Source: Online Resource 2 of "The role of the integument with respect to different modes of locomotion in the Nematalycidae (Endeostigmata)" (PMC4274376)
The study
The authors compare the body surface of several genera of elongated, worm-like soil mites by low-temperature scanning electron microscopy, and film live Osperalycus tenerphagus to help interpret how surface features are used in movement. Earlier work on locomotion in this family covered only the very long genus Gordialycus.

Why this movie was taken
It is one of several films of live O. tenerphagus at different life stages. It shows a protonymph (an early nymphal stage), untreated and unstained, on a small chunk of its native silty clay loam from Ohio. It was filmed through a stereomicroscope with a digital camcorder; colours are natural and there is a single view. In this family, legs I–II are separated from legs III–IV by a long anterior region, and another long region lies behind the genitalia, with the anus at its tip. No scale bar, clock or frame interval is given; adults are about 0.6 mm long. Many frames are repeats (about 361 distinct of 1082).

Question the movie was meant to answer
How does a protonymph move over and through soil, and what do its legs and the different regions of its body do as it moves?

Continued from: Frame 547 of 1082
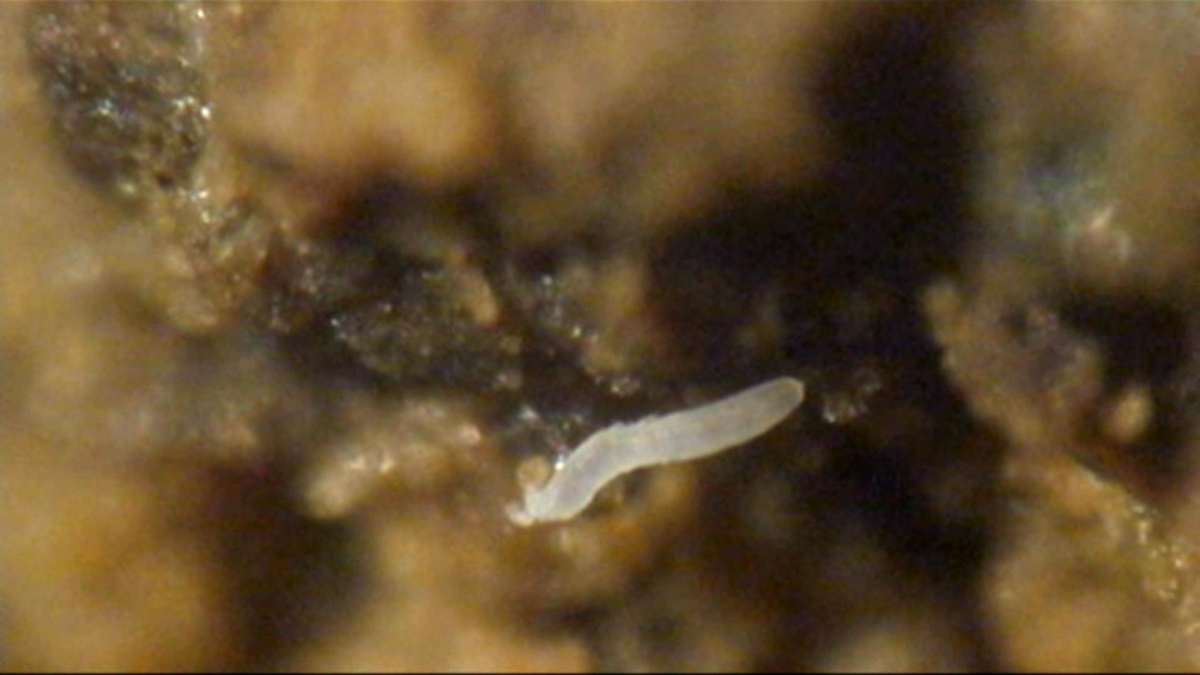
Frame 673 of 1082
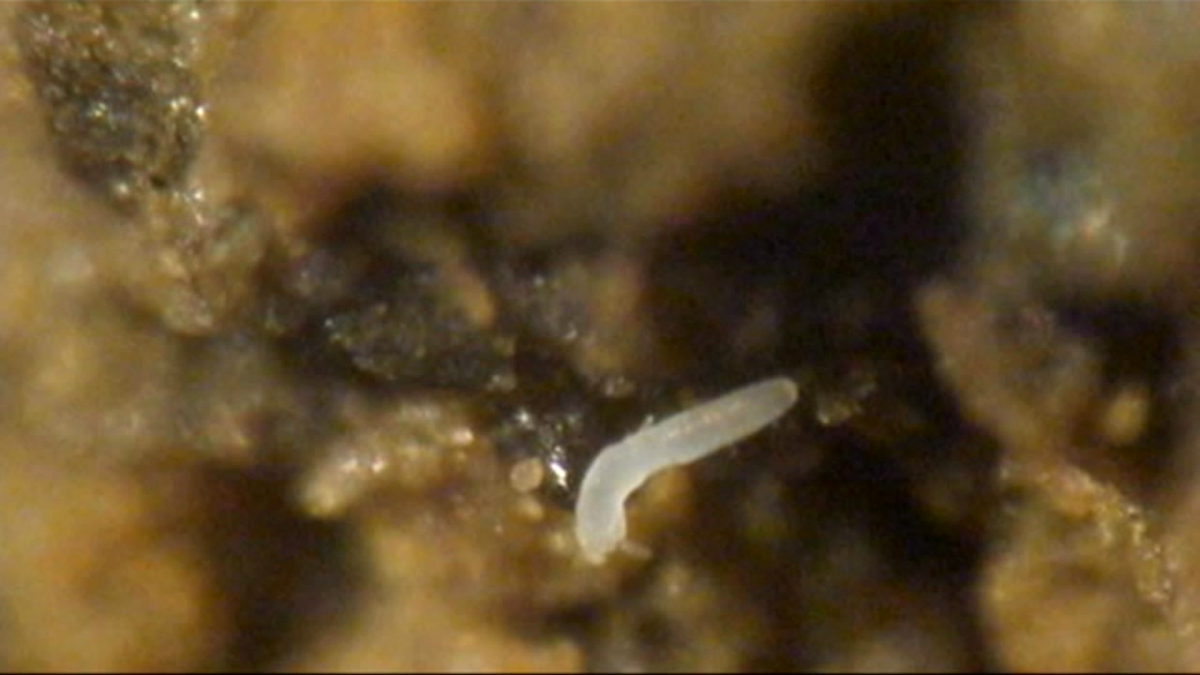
The protonymph gives up the grain and turns its front end toward a new patch of soil. At first it reaches past the grain while two projections, probably legs I–II, extend by turns: one stretches ahead, then another to the side, each returning about every 20 frames (ahead near 548, 569 and 589; sideways near 557, 579 and 600). This alternation is the first clear stepping or probing rhythm, yet the body does not advance. The anterior end then draws back blunt beside the grain. It swings quickly away from the flank where legs III–IV had shown, and continues more slowly until the trunk is strongly bent. The grain is left where it was, so it was probably an obstacle or foothold; feeding remains unproven.

Muscles on the inside of the bend probably shorten while pressurised fluid keeps the front plump. During and after the swing the front legs keep reaching in turn, ahead near 660 and on the inner side of the bend near 652 and 671, as if testing the new surface.

The post-genital region stays nearly straight with its tip almost still, allowing the front to turn independently, though no anchor is visible. Two stubs of legs III–IV stand out around 563–597 and then vanish while fine hairs, probably setae, appear on the opposite flank; one stub returns briefly near 625 and again at the end. Body roll fits the swap of legs for setae, but active leg folding could add to it, and the dorsal or ventral direction of the bend stays uncertain.

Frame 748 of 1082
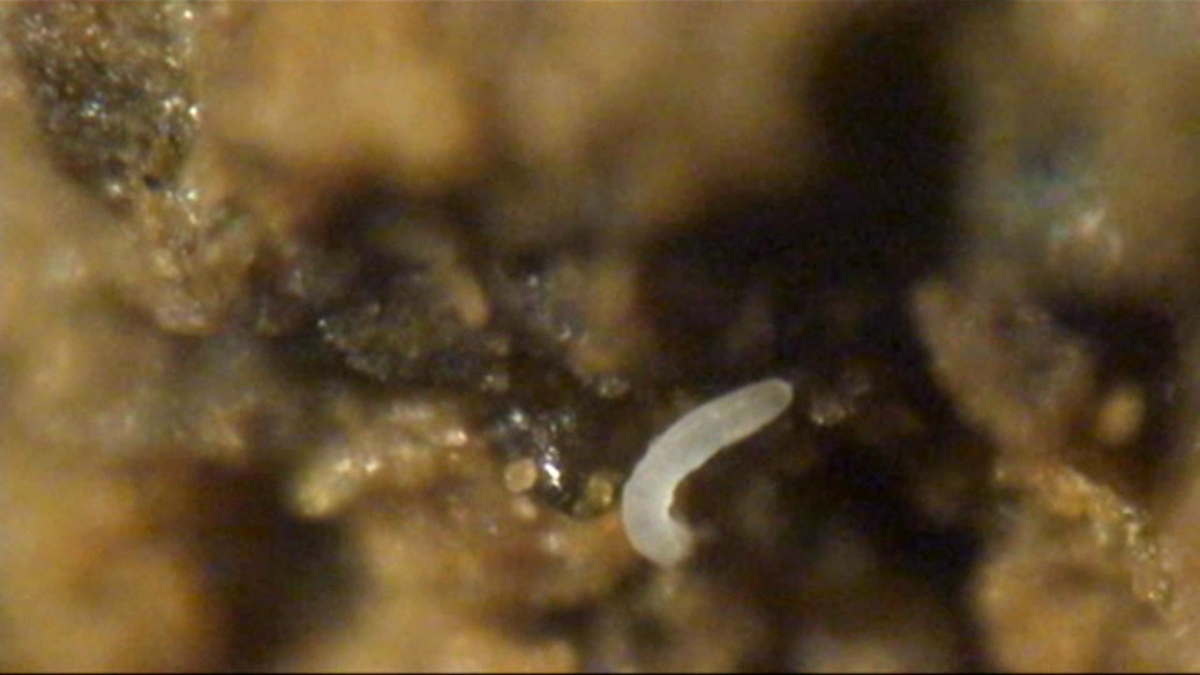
The protonymph deepens its turn, curling its front end into a hook that begins to point back toward its own rear. Most of the change is gradual. The anterior region first becomes blunt and bent inward, then swings further in the later part of the interval, uncovering a rounded grain that it had been covering. The bend also spreads backward, so the trunk forms one smooth arc instead of a sharp elbow.

Muscles along the inner flank probably shorten over a longer stretch, with body fluid keeping the tube plump. The outline looks slightly shorter, but a downward-tilted front could explain this as well as true contraction.

The rear tip hardly moves, so the mite is drawing its front around rather than travelling. This fits a turn in place, though the anchor remains unseen. A projection on the inner side of the front, probably leg I or II, keeps reaching out and withdrawing about every 20 frames (near 690, 709 and 729), so the front legs hold a stepping-like rhythm as the body turns. On the outer flank, legs III–IV also lift and fold repeatedly, near 693, 705–713 and 741–745, while focus and the trunk outline stay steady. This points to active leg movement, less regular than at the front. Neither pair visibly grips soil, so the legs may be searching for footholds.

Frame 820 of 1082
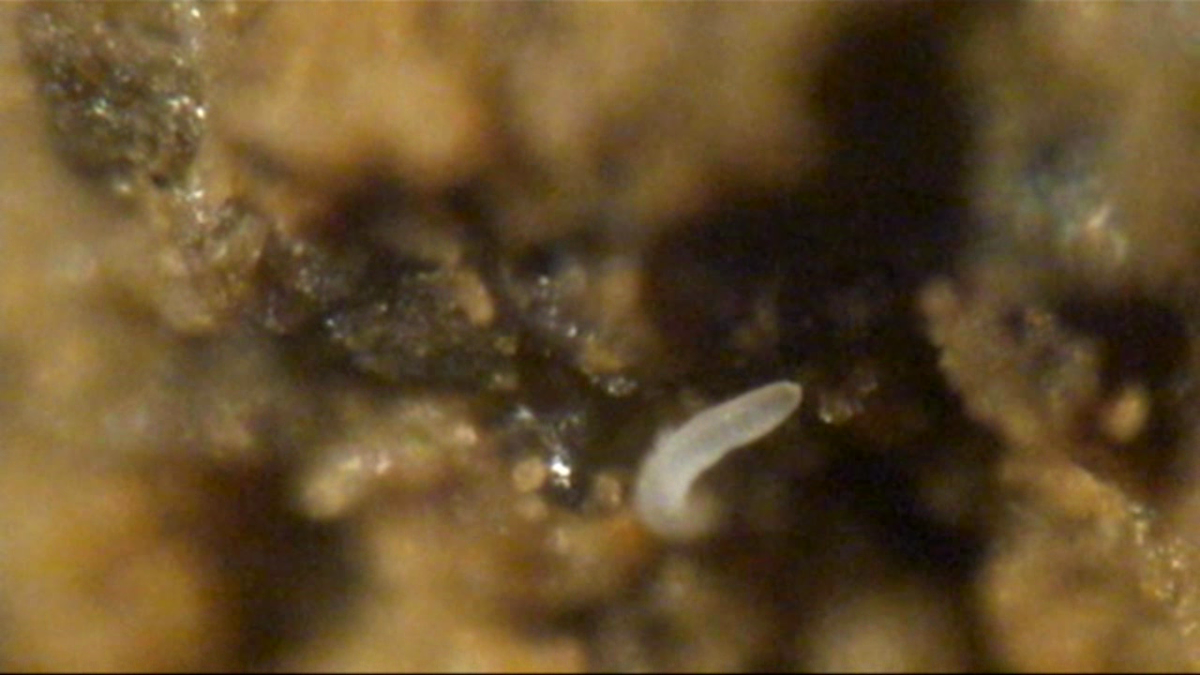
The protonymph tightens its turn and tucks its front end under, probably bending it down into the crevice. The hook draws in early, then its tip rounds off and blurs beside the trunk while the rear half stays fairly clear, so the front is probably leaving the focal plane. A slight refocus late on adds to this. The shorter outline therefore need not mean contraction, although some shortening is possible. Muscles on the inner flank probably hold the bend against body fluid.

On the outer side of the bend, a slender projection, probably leg III or IV, lifts clear of the flank near frame 755, folds flat by about 773, lifts again around 797 and starts to lower from about 811. Both lifts happen at steady focus while the trunk behind changes little, so active leg extension and folding is more plausible than body roll; only the final fading overlaps the refocus. The leg reaches into open space and gains no visible foothold. Its position again suggests the front is bending away from the leg-bearing flank.

The post-genital tip remains still beside its grain, so the animal is still reorienting without travelling.

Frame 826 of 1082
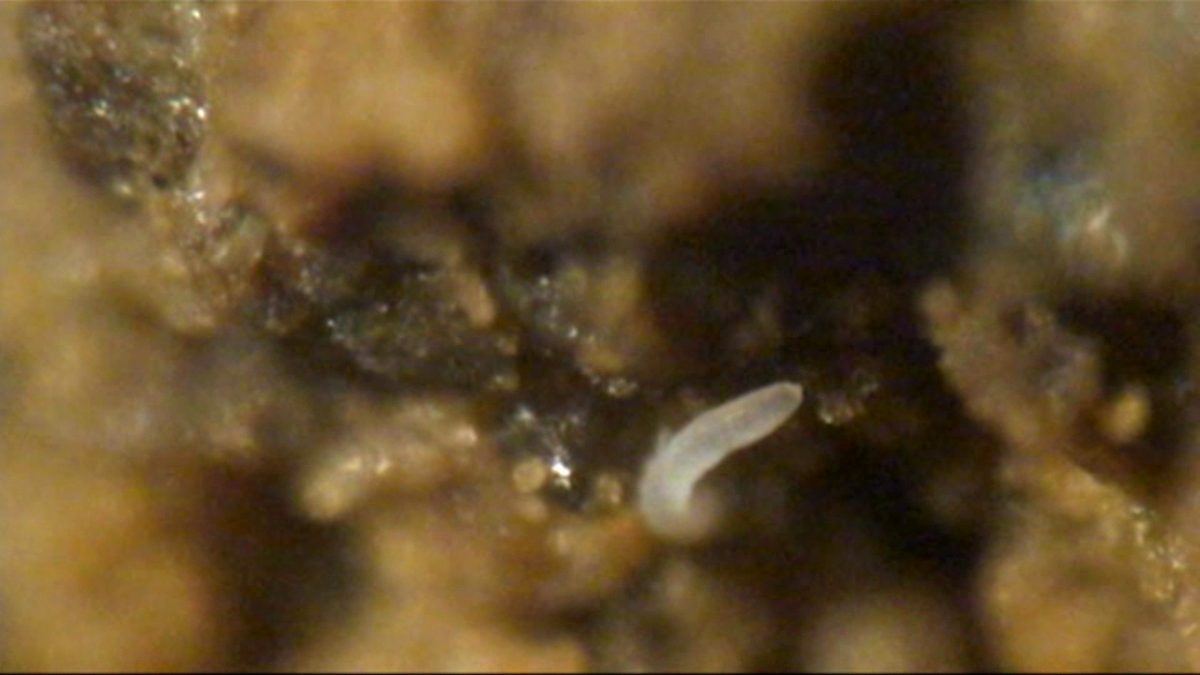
The protonymph holds its tucked turn while probably raising one or both of legs III–IV again from the outer side of the bend. They lie as a low bump at first, then a small pointed projection lifts clear of the flank and remains up at the end. The neighbouring trunk keeps almost the same outline, so this adds modest support for active leg movement over body roll, although slightly sharper focus may exaggerate it. The legs still point into open space away from any visible soil, so they are not pushing the body along. This could be repositioning or searching for a foothold.

The front end stays curled and blurred, probably still below the focal plane, with no sign of reaching a new surface. The post-genital tip remains in place beside its grain. Sustained tension along the inner flank probably maintains the hook against the body fluid, and there is no travel.

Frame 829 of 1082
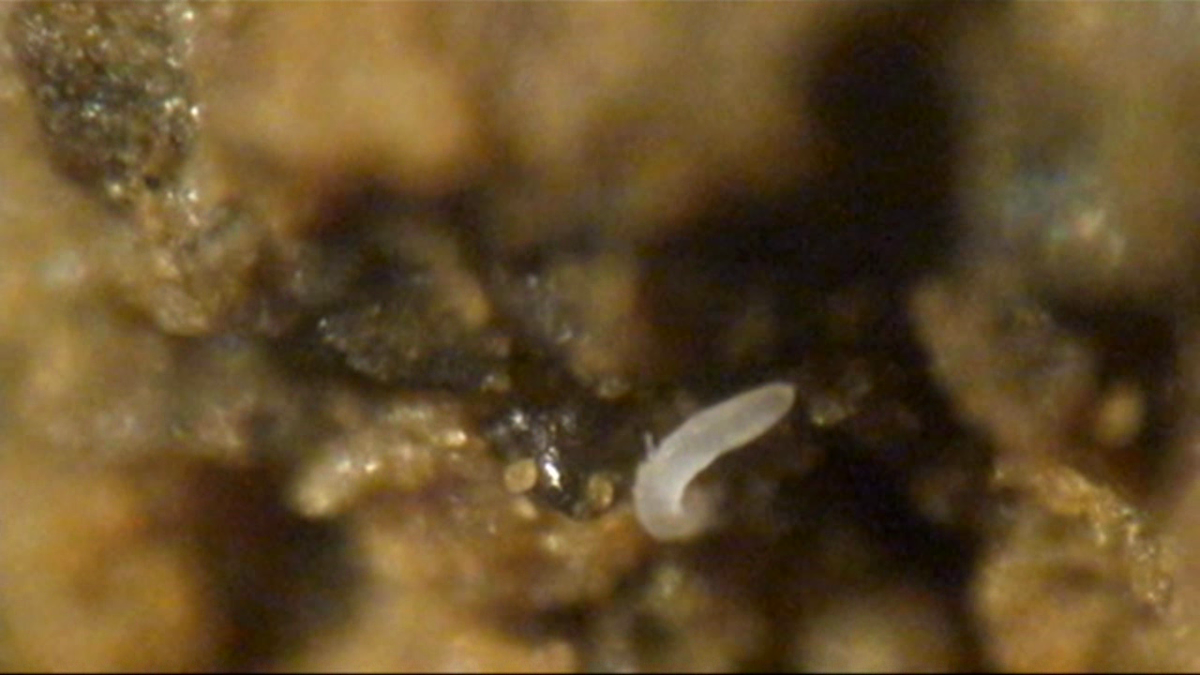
The protonymph holds its tucked turn, with no movement of its own that can be separated from a refocus. The soil and the mite shift together, so this is not travel. The trunk keeps the same arc and the post-genital tip stays beside its grain, so steady muscle tension along the inner flank is probably still working against the body fluid.

The deeper focus makes the bent anterior region clearer while higher soil blurs. This supports the earlier reading that the front is bent down into the crevice, and that part of its short outline is foreshortening. Its very end is still hazy, so legs I–II and the mouthparts cannot be followed.

One slender projection, probably one of legs III–IV, now stands out crisply on the outer side of the bend, still pointing into open space. It had begun to lift before the focus changed, so it is probably a raised leg, but because it sharpens with the focus no further raising can be claimed here. It shows no step or push.

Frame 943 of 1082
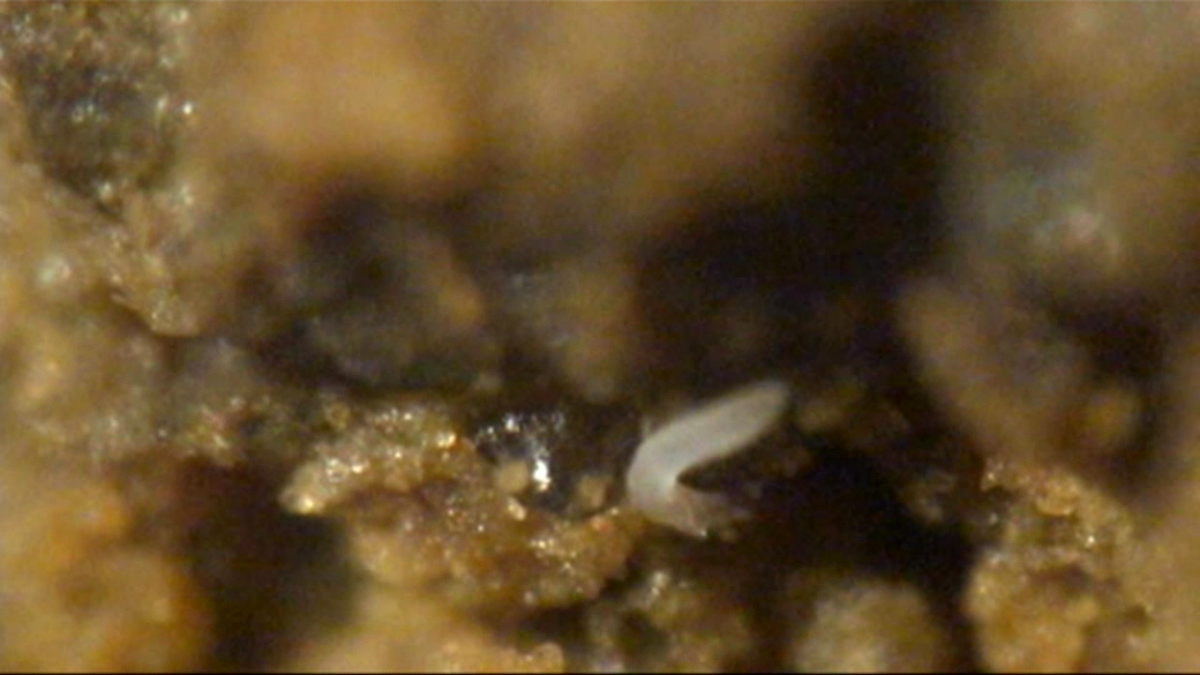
The protonymph carries its turn into a hairpin, bringing its front end out of the tuck to reach back beneath its own rear half. Early on, pale projections, probably legs I–II around the mouthparts, spread from the front, and they keep changing reach through the interval without clear headway. This fits probing for a foothold on a new route. The front sharpens when the rear blurs, confirming that it lies deeper in the crevice. By the end the inner bend looks more sharply creased, so flexor muscles on that flank are probably still folding the soft cuticle against body fluid.

On the outer side, two separate projections, probably legs III and IV, move at different times. The rearward one is raised at the start and settles low by about frame 855. The forward one then rises three times, near 861–869, 881–889 and 921–929, folding away between, and the rearward one lifts again at the end. Refocusing overlaps some of these changes, but the forward leg also vanishes while focus is steady, so the two legs probably move actively and independently. Neither clearly grips soil. The post-genital tip stays put, so there is still no travel.

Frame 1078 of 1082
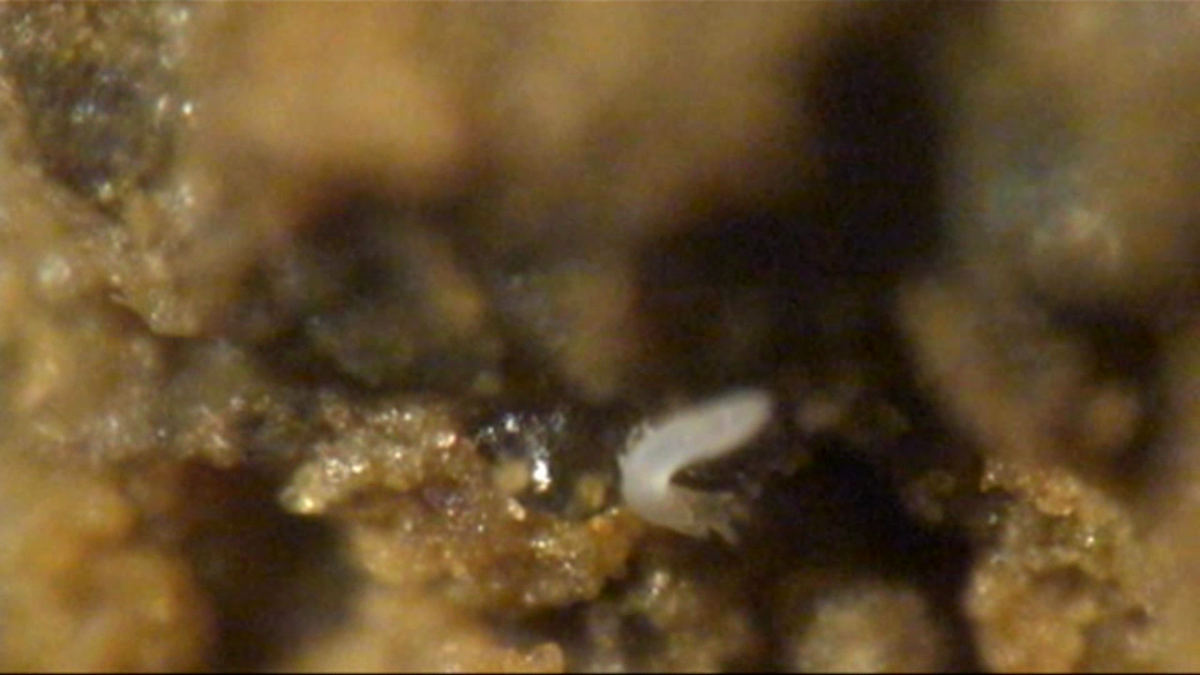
The protonymph keeps its hairpin, and its rear finally begins to follow. Until about frame 1010 the post-genital tip holds its place beside the grain. It then pulls away in steps and stops by about 1065, having moved roughly a third of a trunk width, or about 6% of body length. The bend moves a smaller distance in the same direction while the soil stays put, so the whole rear half slides lengthwise toward the outer side of the bend. The tip moves further than the bend, so some shortening of the rear is likely, though tilt could contribute. This could be the front pulling or the rear contracting; the tip was not permanently anchored.

Meanwhile legs I–II and the mouthparts probably spread and probe deeper in the crevice; one projection reaches far out midway, then ends less extended. On the outer side, legs III–IV rise from about frame 981 into separate, slender projections that persist through changes of focus. The rearward one arches back over the flank, leaving a small gap beneath it by about 1005, while the forward one later sinks lower. This makes active extension more convincing than body roll, but they still show no clear grip or stepping rhythm.

Across this film, the animal mainly bends and turns its regions independently, with little net travel.

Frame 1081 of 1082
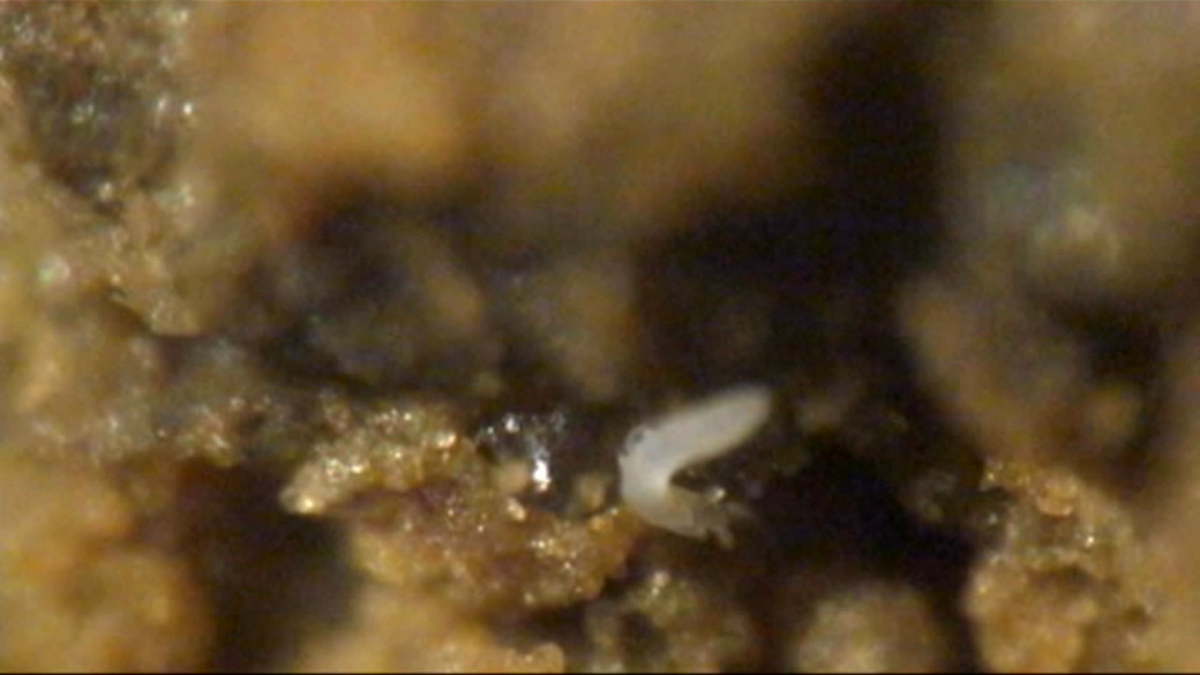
The protonymph holds its hairpin to the end of the film, with no measurable travel. The post-genital tip stays where it ended in the last note, clear of its grain, so its late shift toward the bend neither continues nor reverses here. Flexor muscles along the inner flank are probably keeping the crease closed against the body fluid.

Only the front legs hint at activity. Around the front end, projections that are probably legs I–II with the mouthparts change their spread slightly, while the trunk beside them keeps its outline; the focus also changes, so even this is uncertain. On the outer side of the bend, the rearward of legs III–IV keeps the arched posture it already had, with a small gap beneath it, so it is held rather than newly flexed. No leg visibly grips or steps, and the film ends before showing whether the rear will follow the front along its new route.

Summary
The protonymph probably works as a pressurised tube: muscles on one flank bend a region while body fluid keeps it firm and soft cuticle folds. Its anterior and post-genital regions bend independently. Up to about frame 175, the front stayed at a soil edge while the post-genital region swung freely, ending in a curl toward legs III–IV. By frame 238 the roles had reversed: the rear tip stayed nearly still while the front left the edge and probed nearby grains. The rear straightened by frame 412, carrying the middle of the trunk forward although the tip hardly moved. The front reached and withdrew around one grain to frame 547, abandoned it by 673, hooked back by 748, tucked downward by 820–829 and formed a hairpin by 943. From about 547 to 730 the front legs reached out in a rhythm of about 20 frames, at first clearly alternating. Between about 1010 and 1065 the rear tip pulled away from its grain by roughly 6% of body length, and the bend moved a little in the same direction. This shift holds when tip and soil are compared at the same focus, so it is real. The mite turned around with little net travel.

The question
The movie answers this partly. It shows well how a protonymph reorients in a crevice: one region bends while the other stays comparatively still (frames 1–184 for the rear, 238–943 for the front). Legs I–II, probably together with the mouthparts, extend and withdraw rhythmically at the front (clearest at 547–730), so stepping-like leg movement accompanies the body bending. Legs III–IV lift and fold repeatedly from about frame 690, at steady focus and therefore probably actively, but without a regular beat or a visible grip. The rear follows the front only at the end. In a companion protonymph film titled as dragging of the posterior region, the whole rear slides along behind the front, which suggests the late shift here could be the start of the same movement. Sustained travel, burrowing and a complete locomotor cycle are not shown. True stretching and contraction cannot be separated from tilt, and hidden contacts prevent a test of anchoring or of how much the legs push.

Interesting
1. The post-genital tip stays almost fixed beside its grain from about frame 175 to 1010, despite a visible gap, and most strictly from frame 321. Hidden support, adhesion through a water film, or simply low load on the tip could explain this. Companion films are titled anchorage of the posterior region in an older instar and dragging of it in another protonymph, so either use is possible. I am confident of the stillness but not of the cause. Side-view filming on clear substrates, wet and dry, could locate contacts.

2. The final hairpin places legs III–IV on its outer side (frames 826–1081), opposite to the early curl toward those legs (frame 184). The trunk may flex strongly both dorsally and ventrally, allowing reversal in narrow pores. I am moderately confident, as body roll could mislead. Two-angle filming in channels of known width, with muscle and cuticle-fold imaging, would test it.

3. The front legs keep a steady beat while the body goes nowhere, and legs III–IV rise irregularly into open space. The legs may run a stepping programme that moves the body only when they find a foothold, or they may be feeling for surfaces; balance or raising by internal pressure is also possible for legs III–IV. The front rhythm is measured, but its function is a guess. Sharper high-speed filming with walls placed within and beyond reach could show whether contact changes leg timing or turning.

